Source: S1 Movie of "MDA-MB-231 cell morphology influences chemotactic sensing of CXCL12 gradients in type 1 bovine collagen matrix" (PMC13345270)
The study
The authors embed MDA-MB-231 cells, a human triple-negative breast cancer line, in type 1 bovine collagen gels (1.5 or 2.0 mg/mL) inside a chemotaxis slide, where a gel-filled main channel lies between two reservoirs. They apply gradients of the chemokine CXCL12 (0 to 500 ng/mL), film single cells, and measure their movement and shape.

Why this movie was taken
It is the negative control, with no chemoattractant, in 2.0 mg/mL collagen. The cells are unlabelled and imaged in brightfield; the paper says images were inverted so that cells have a dark outline for tracking. The coloured lines appear to be tracks from the automated software CellTraxx; the meaning of individual colours is not given. In the gradient experiments CXCL12 was added to the left reservoir, with the gradient along x (horizontal). Images were taken every 10 min for 24 h, but this file has 37 frames and no printed clock, so its frame interval and total span are uncertain. Scale bar 100 µm.

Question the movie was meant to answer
How do the cells move, and what shapes do they take, in this gel when no chemoattractant is added?

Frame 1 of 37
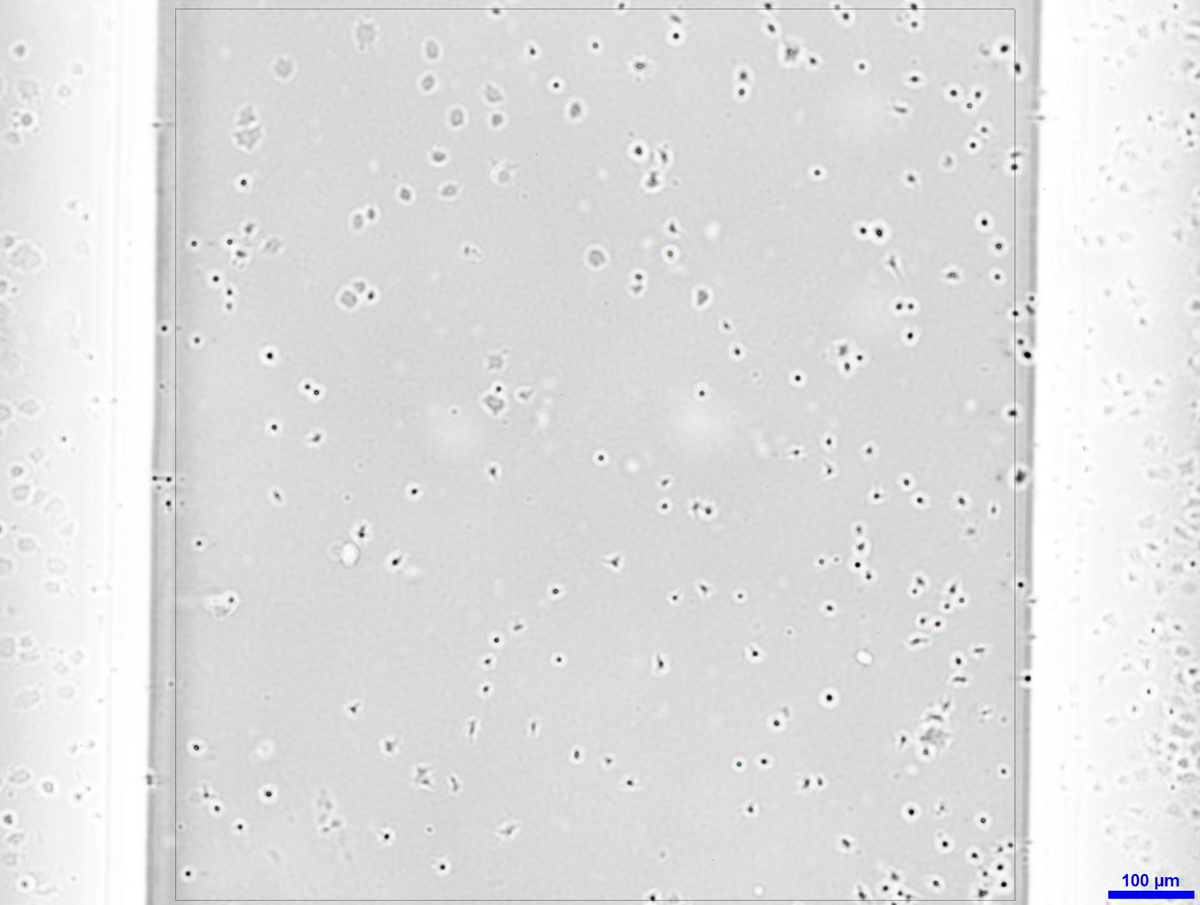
MDA-MB-231 cells are scattered singly and in small groups through a collagen gel, where fibres give them grip but also form pores they must squeeze through or remodel. In other 3D work, these mesenchymal-like cancer cells pull themselves along by actin-driven protrusion, integrin adhesion to collagen and actomyosin contraction, sometimes degrading matrix with proteases. They can also move in a rounder, more weakly adhesive way. They are known to express CXCR4, the receptor through which CXCL12 can bias protrusion up a gradient. Here no chemokine is added, so the control asks how far the cells move and which shapes they adopt on their own, and whether the gel or chamber imposes any direction.

At the start most cells are compact and rounded, about 10–20 µm across, while a minority are spindle-shaped or carry short, pointed protrusions, so some have already polarised and probably gripped fibres. Their long axes share no obvious direction. The larger, pale, broad-outlined bodies, common in the upper left, may be cells spread at another depth or simply out of focus. Cells are denser toward the right reservoir, an uneven start that does not itself indicate migration. Tracks have barely begun, so motility cannot yet be judged.

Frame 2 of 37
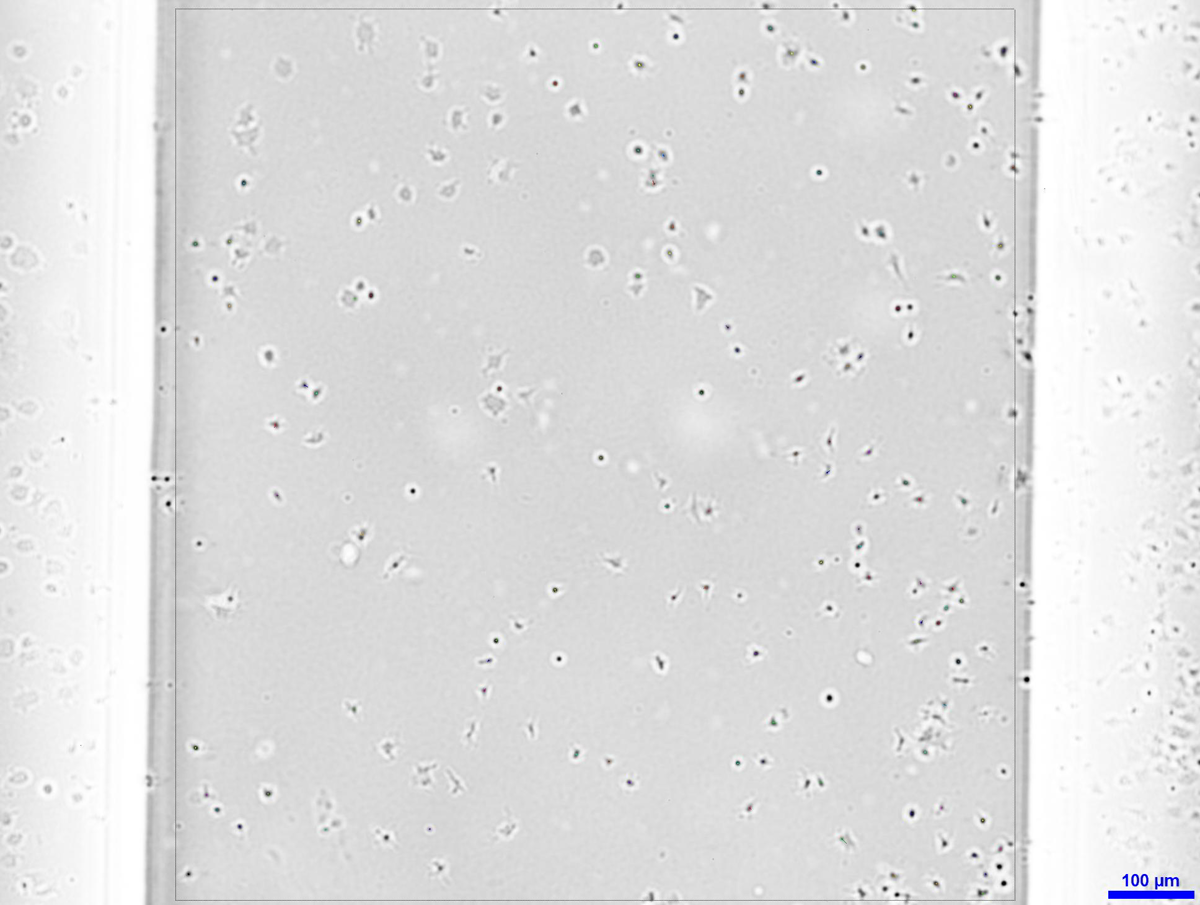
Many cells are leaving the rounded state and pushing protrusions into the collagen, while their bodies have hardly moved. Near the left side of the gel, a compact pair turns angular, the round cell below them grows short spikes, its neighbour stretches into a crescent, and another cell further down extends tapered processes at both ends. Toward the right reservoir, several cells become spindles or triangles. The processes point in mixed directions, as expected without a cue.

Cells rounded by detachment and embedding are probably re-engaging fibres through integrins, with actin polymerisation driving the extensions. Opposed processes may pull against each other, which would help explain shape change without travel. Other cells stay round beside spreading neighbours, so a focus shift alone is unlikely; they may lack adhesion, be slower to spread, or be dying.

Several of the large pale bodies noted earlier now have jagged edges, which supports their being live, spreading cells, probably at another depth.

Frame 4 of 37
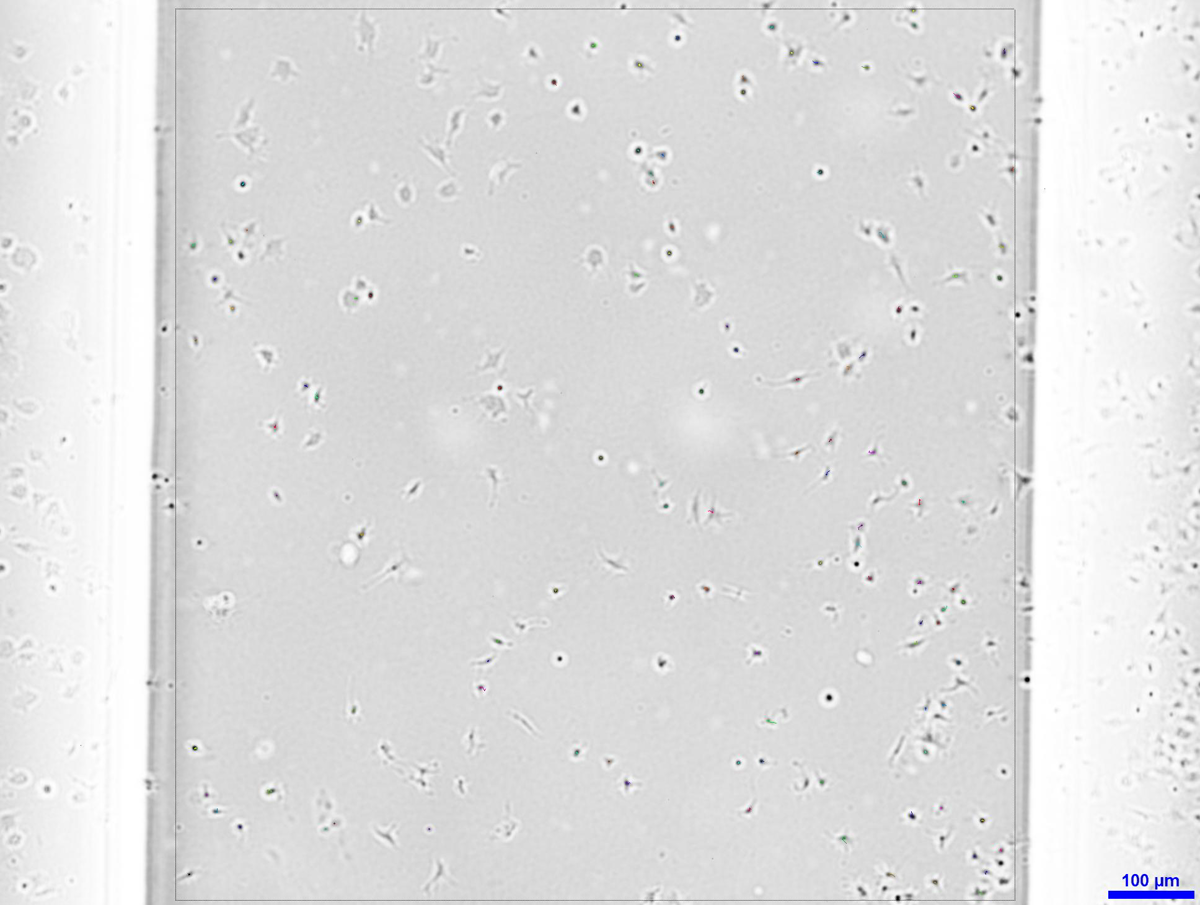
The cells are moving from tentative spreading to real polarisation, concentrating protrusion along one axis while their bodies mostly stay put. Beside a small group on the right side of the gel, a compact cell has become a spindle about 70 µm long, with thin processes at both ends. Several pale upper-left cells also stretch out, confirming that these are live. A round cell left of centre has become a spindle only now, so at least some rounded cells were merely slow spreaders.

The change is reversible: a triangular cell above centre pulls in its corners, an angular cell near the left edge becomes lobed and compact, and a small spindle in the lower half rounds up. Adhesions are probably being tested, with actomyosin retracting processes whose grip fails.

Long axes still point in mixed directions and tracks remain very short, so there is vigorous shape change but little net migration. Some dark round cells remain unchanged.

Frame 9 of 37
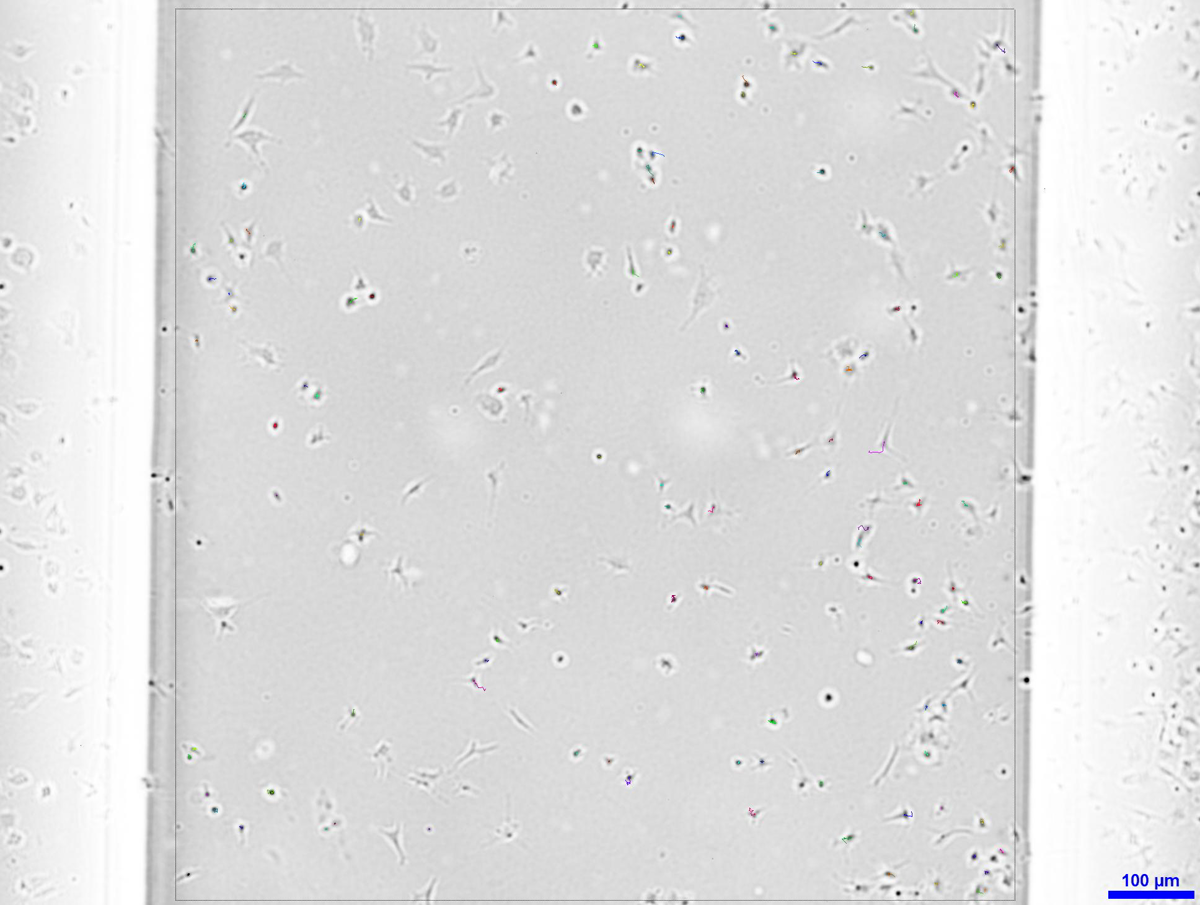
Cells are now turning some of their shape change into movement, but the steps are small. Near the right side of the gel, a small spiky cell shifts about 10 µm further toward the right reservoir, about 15 µm in all since the start, and grows a tapered process roughly 50 µm long at nearly a right angle to that step. It has probably found firmer grip on another fibre. Most tracks stay within about a cell width and curl or double back, with no shared heading.

Polarity keeps being rebuilt. A broad, rounded cell above centre becomes a long spindle, and a compact cell near the left edge spreads into a triangle with long arms, while a spindle left of centre becomes star-shaped. The spindle on the right side pulls in one end and keeps a thin process at the other. This fits actomyosin pulling in weakly held processes, though adhesion and force are not visible.

A dark, round cell beside the lower-left gel boundary splits at frame 6 into two bodies that stay side by side, with small blebs around them. This is probably a division, so roundness here can mean mitosis as well as poor grip. Several other dark round cells stay unchanged, so motility is uneven across the population.

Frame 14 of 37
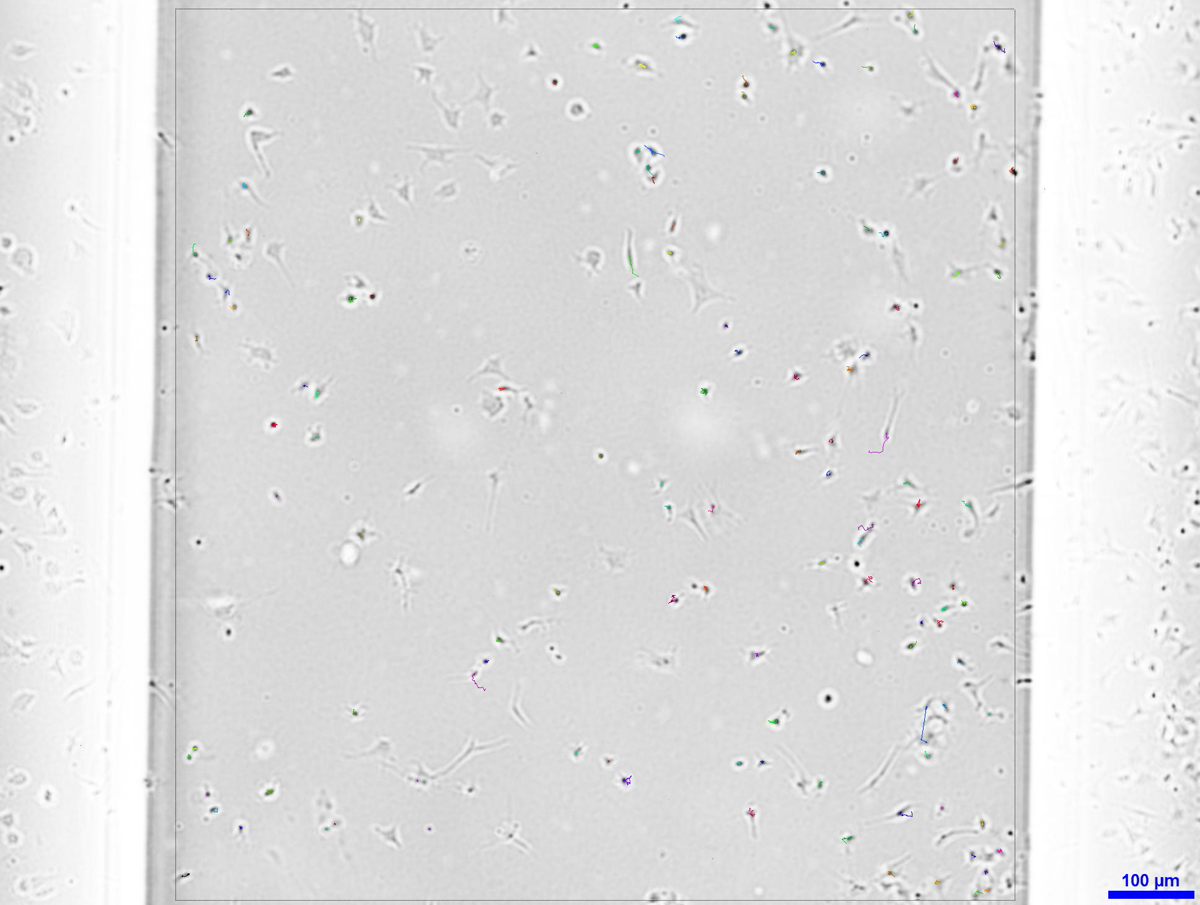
A few cells now complete a mesenchymal step, in which a stable process chooses the path and the body follows. The small migrating cell near the right side of the gel first lengthens the process it had built to about 60 µm, loses a faint trailing one, and has begun to draw its body along that line, about 10 µm so far. The movement is nearly perpendicular to the axis a CXCL12 gradient would take. A slim spindle above centre does the same, its body advancing about 20 µm behind a long process. Firm adhesion in front with contraction and rear release would explain this order, supporting the earlier guess of firmer grip.

Most protrusions yield no such step. A tailed cell nearby pulls its process in, briefly spreads again and ends rounded. A pale spindle above centre becomes triangular, while a branched cell in the lower left lengthens. At the right gel boundary, a cell forms a long, thin process reaching into the collagen. In the lower half, a cell that had been round from the start splits into two small bodies, either by dividing or by breaking up.

Most tracks remain local and share no heading. The new long, straight track in the lower-right cluster could be a tracking switch between touching cells.

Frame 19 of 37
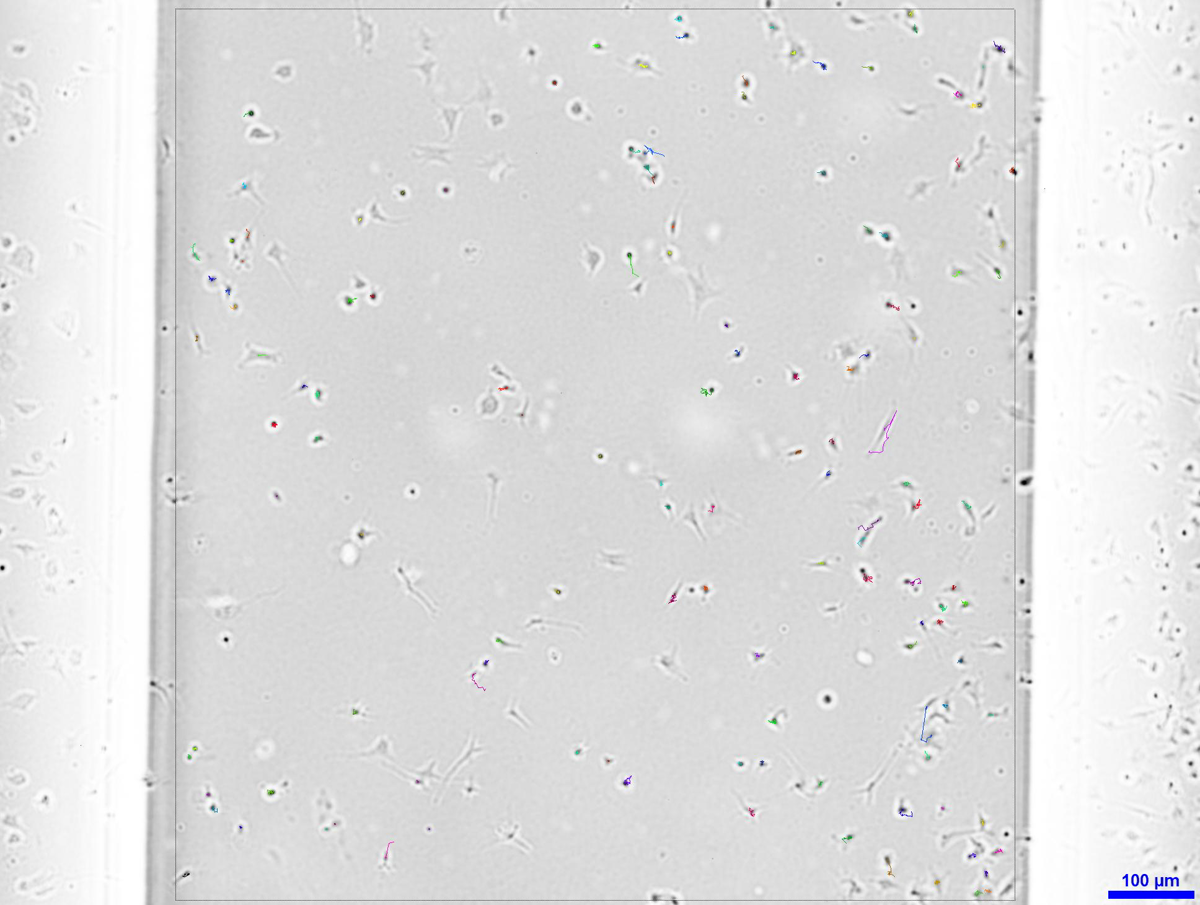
Polarity in these cells persists long enough for a step but not for sustained travel. The small migrating cell near the right side of the gel advances about 30 µm within one frame, then loses its leading process and slides back roughly 25 µm along almost the same line as a spindle. Its firmer grip was therefore temporary. Retracing suggests one axis of easy movement, perhaps an aligned fibre or a tunnel it opened, though the collagen is not resolved.

Other cells swing between extremes. The slim spindle above centre that had advanced now retracts its process and rounds up where it stopped. A short spindle left of centre and two spread upper-left cells also become compact, dark and round, while a branched cell left of centre straightens into a spindle. The cell at the right gel boundary keeps its long process, then loses it within one frame, probably by release and contraction. Rounding could also mean mitosis or death. The two small bodies formed from a round cell in the lower half draw together, shrink and turn pale and granular, so that cell or its daughters are probably dying.

Tracks still share no heading. The long straight track in the lower-right cluster hardly grows, favouring a tracking switch.

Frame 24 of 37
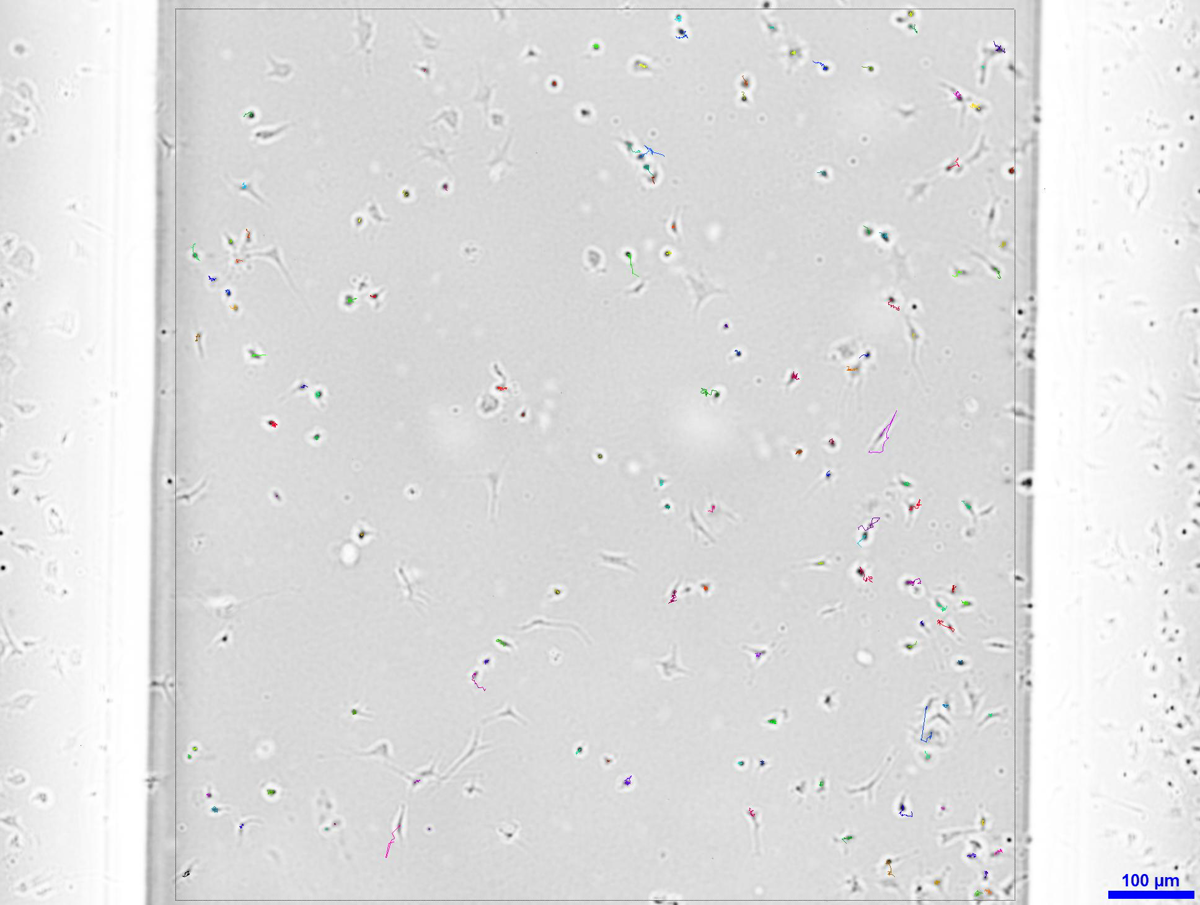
Contraction and renewed spreading keep alternating here, and persistence is lost mostly by reversal. Near the bottom left, a small cell that had crept one way stretches into a spindle about 60 µm long and brings its body back roughly 40 µm along nearly the same line, passing the place where it set out. The small migrating cell near the right side grows a process at its former rear and slides another 5–10 µm backward, so its reversal continues as a change of front. Two cells retracing supports the idea of easy lanes, perhaps fibres or opened tunnels, though reversal of an already bipolar cell needs no lane.

Rounding is often temporary. A compact upper-left cell and a dark round cell near the lower-left boundary both regain pointed shapes, which argues against death for these two. In the lower right, a cell that had been dark and round since the start draws out into two lobes and begins to spread, which may be a late division. Meanwhile a branched cell near the left edge and a multi-armed one in the lower half retract into compact bodies, so probably adhesions fail in some cells as they form in others.

A long-tailed upper-left cell extends its process with little body movement. Headings remain mixed, and many dark round cells hardly change.

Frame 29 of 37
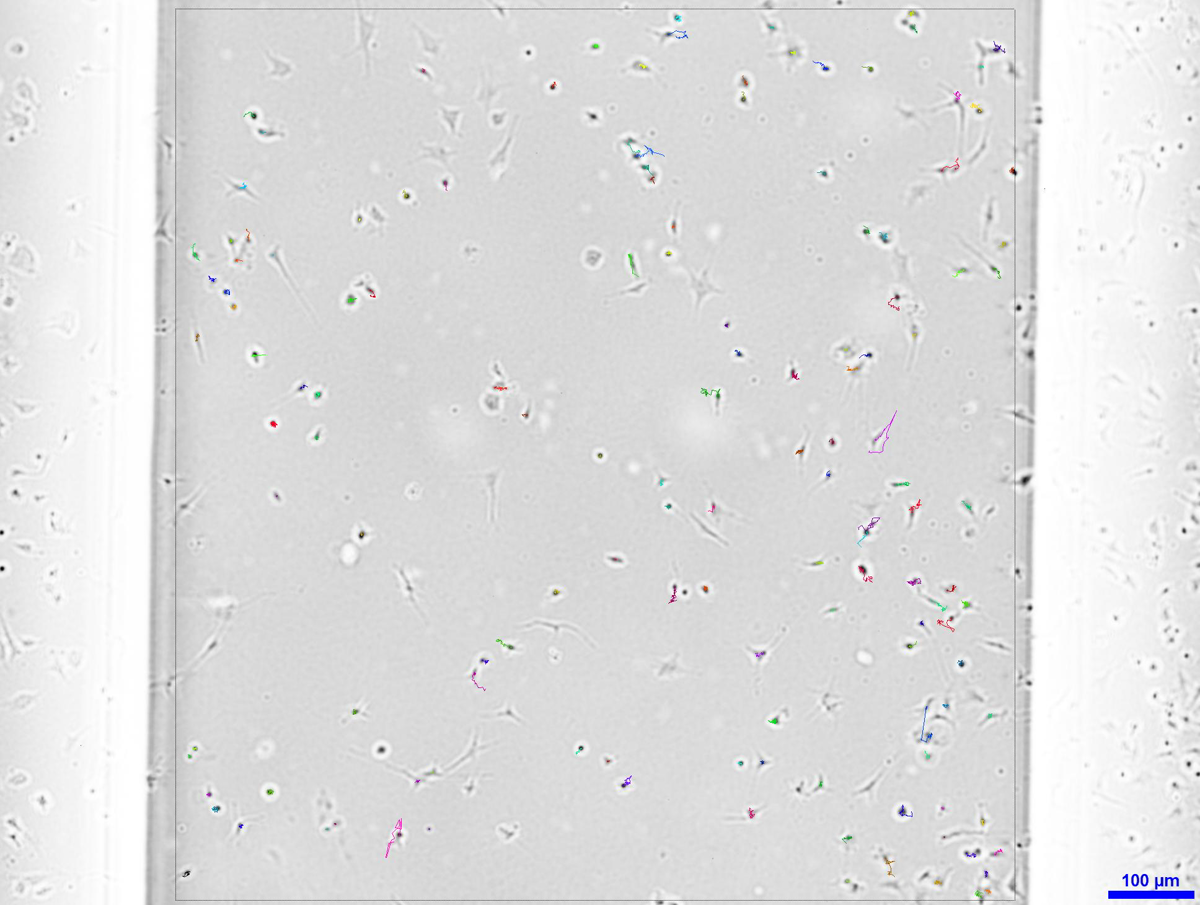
Rounded and spread states keep exchanging in both directions, so the population is still actively probing the gel with little gain in distance. Right of centre, a mostly round cell that had already drifted about 20 µm with little visible protrusion sends out a process on one side, then replaces it within two frames by one on the opposite side. A new process is therefore not yet committed to one path. Near the left gel boundary a small dark cell stretches into a spindle up to 100 µm long, its ends meeting neighbouring cells, and the two-lobed cell in the lower right becomes star-shaped.

Meanwhile a spindle below centre, a spread cell near the top and a long-armed cell in the lower left all contract into round bodies. The last becomes smoothly spherical with no arms left, as expected of mitotic rounding, though failed adhesion with cortical tension could look the same. A cell left of centre that had rounded earlier fades to a pale, granular remnant, probably by dying.

Retracing goes on: the cell near the right side creeps back another 5–10 µm and shortens, and the slim cell above centre starts back along its own path. The bottom-left cell rounds up. In the upper right, one cell creeps about 10 µm toward the left reservoir behind a short process, while a neighbour extends a process about 70 µm long to it, so contact between cells may also guide shape. Tracks share no heading.

